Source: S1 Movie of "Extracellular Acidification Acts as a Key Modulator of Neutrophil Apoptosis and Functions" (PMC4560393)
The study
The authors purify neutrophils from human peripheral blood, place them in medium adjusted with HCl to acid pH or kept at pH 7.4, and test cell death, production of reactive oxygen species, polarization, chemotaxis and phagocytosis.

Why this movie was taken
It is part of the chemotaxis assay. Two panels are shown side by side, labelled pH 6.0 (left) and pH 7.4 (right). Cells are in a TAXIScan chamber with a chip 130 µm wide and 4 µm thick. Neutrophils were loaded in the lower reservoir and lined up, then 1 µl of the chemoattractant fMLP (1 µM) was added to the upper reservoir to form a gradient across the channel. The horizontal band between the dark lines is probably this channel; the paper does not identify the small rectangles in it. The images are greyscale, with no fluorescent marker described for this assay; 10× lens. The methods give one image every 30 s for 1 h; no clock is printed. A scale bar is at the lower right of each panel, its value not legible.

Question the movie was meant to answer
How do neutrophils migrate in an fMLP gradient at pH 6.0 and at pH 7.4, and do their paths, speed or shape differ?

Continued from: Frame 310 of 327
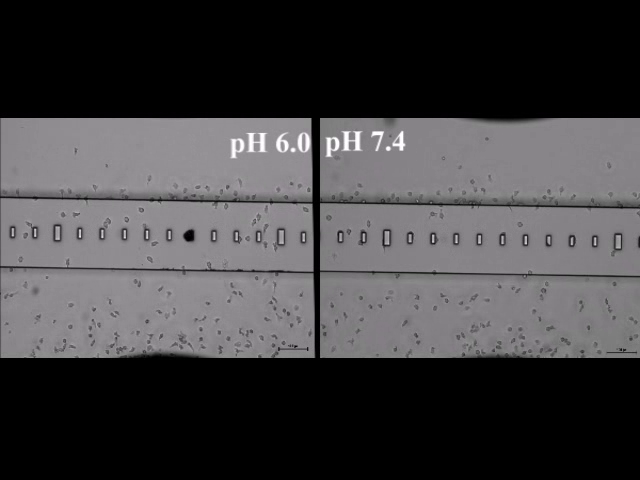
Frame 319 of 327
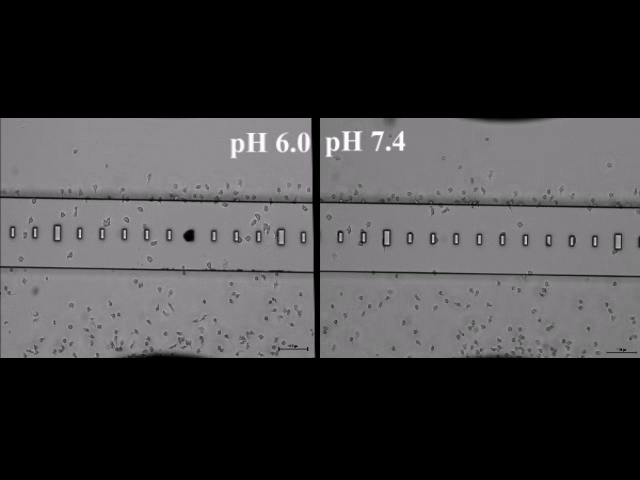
The acid-exposed neutrophils are still climbing, and contact again shapes how far each gets. At pH 6.0 the two entrants that reached neighbouring posts now diverge: one slides up the flank of the large post, while the other passes the smaller post, catches the slender cell that had stopped beyond it, and joins it as a broad, lobed pair. The newcomer covers the same stretch in which the slender cell gains almost nothing, so a lack of local peptide is an unlikely cause of that stall. Traction or front assembly within that cell is a better guess. Earlier lobed pairs separated, so this one may too, but the frames do not yet show it.

The compact cell, the pale ruffled cell and the two between posts remain in place, marking a persistently unresponsive or held minority. At pH 7.4 the few cells left beyond the posts reshape with little climb, and arrivals still linger at the mouth. Acid therefore still permits late directed migration.

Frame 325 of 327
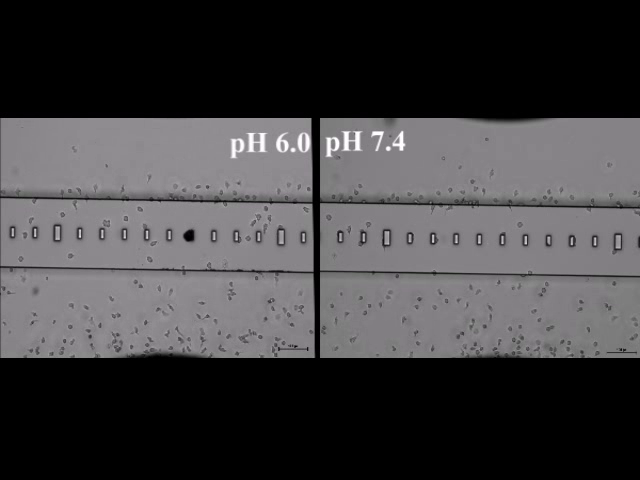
The acid-exposed neutrophils keep climbing to the very end. At pH 6.0 the broad, lobed pair beyond the small post comes apart: one cell pulls free and climbs about two cell lengths past its partner, which stays behind with its tail still down-gradient. Contact thus held it only briefly, as with earlier pairs. The cell on the large post's flank reaches the tip. Most other cells beyond the row gain little ground, and the compact cell, the pale ruffled cell and the two near the posts stay put, though so short an interval cannot show that they are permanently stalled.

In the pH 6.0 reservoir, a long cell touching a smaller one shortens and changes shape, and others lengthen or bend in different directions. Their actin and myosin are evidently still active, but the fronts share no heading, probably because the gradient there is shallow. At pH 7.4 the channel is sparser and arrivals sit at the mouth or a few cell lengths beyond.

Over the whole movie, acid delayed the main crossing and left more cells in the channel, about 26 against 15, without abolishing polarity or directed climbing. One chamber per pH cannot exclude differences in gradient or loading as contributors.

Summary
Neutrophils polarize up an fMLP gradient. In other work, FPR1 signalling builds an actin-rich front while RhoA and myosin II retract the adherent rear [PMC3808352]. No clock is printed; the 327 frames hold about 109 different images, each shown three times, so at the stated 30 s per image the movie lasts about 54 min. Rows at both pHs start at the lower edge and have entered the 4 µm gap by frame 34 (about 5.5 min), with similar fronts at frame 52 and first contact with the posts near frame 64 (about 10 min). The bulk of the pH 7.4 row then gets ahead: an arc is beyond the posts by frame 100 (16.5 min), and its first cells gather at the upper mouth by frame 157 (26 min) while others are still crossing. At pH 6.0, most cells are still at or below the posts at frame 100, and collection at the mouth becomes clear around frame 196 (32.5 min). Cells then spread slowly past the mouth, and late entrants still climb in both panels. By frame 325 (54 min), about 26 cells remain inside the channel at pH 6.0 and about 15 at pH 7.4. Trailing threads, stalls and recoveries show that detaching the rear and passing neighbours or posts probably shape progress.

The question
The movie answers it partly. Neutrophils at both pHs climb toward fMLP, so pH 6.0 does not abolish directional sensing. The population crosses later at pH 6.0: allowing for the larger row at pH 7.4, half of the row is past the posts roughly 3 to 4 min later in acid (a rough estimate from cell area, near frames 115 and 136). Early fronts are similar (52), so the lag appears mainly during the post crossing, and more cells remain in the channel at the end (325). Paths bend around posts in both panels; a sideways excursion and a brief reversal were noted at pH 6.0, each in one cell, and stalls at both pHs. Shape is not clearly different: elongated cells with threads occur at both pHs. One chamber each, unequal loading, unmeasured gradients and few followed cells prevent a firm conclusion about individual speed.

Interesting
1. Arrivals slow at the upper mouth but do not all stop there. From about frame 172 at pH 7.4, and later at pH 6.0, cells move on into the upper reservoir, the farthest reaching roughly 40 to 60 µm by the end (265, 325). The gradient may flatten there, FPR1 may desensitize, or cells may have to reorganize on leaving the thin gap. The accumulation is clear, its cause uncertain. Image a fluorescent tracer alongside the cells, and compare cells with impaired FPR1 desensitization.

2. A minority stays stalled while neighbours climb through the same region. At pH 6.0 several do so (247 to 325), but at pH 7.4 a round cell beyond the posts also sits still from about frame 163 to the end, and edge cells wait throughout. Acid might raise their number through cytosolic pH, adhesion or viability, but the movie does not show that it causes stalling. Track single cells with pH and viability dyes in replicate chambers, then restore pH 7.4.

3. Touching cells form lobed pairs that barely climb, then often separate, with at least one partner resuming (118 to 133 at pH 7.4; 247 to 289 and 319 to 325 at pH 6.0). A pH 7.4 cell also lost ground time against a stationary neighbour before breaking away (247 to 289). Contact may disrupt a single front. This is suggestive, since posts also obstruct. Test sparse loading in post-free channels with an actin reporter in neutrophil-like cells, with and without LTB4 receptor blockade.

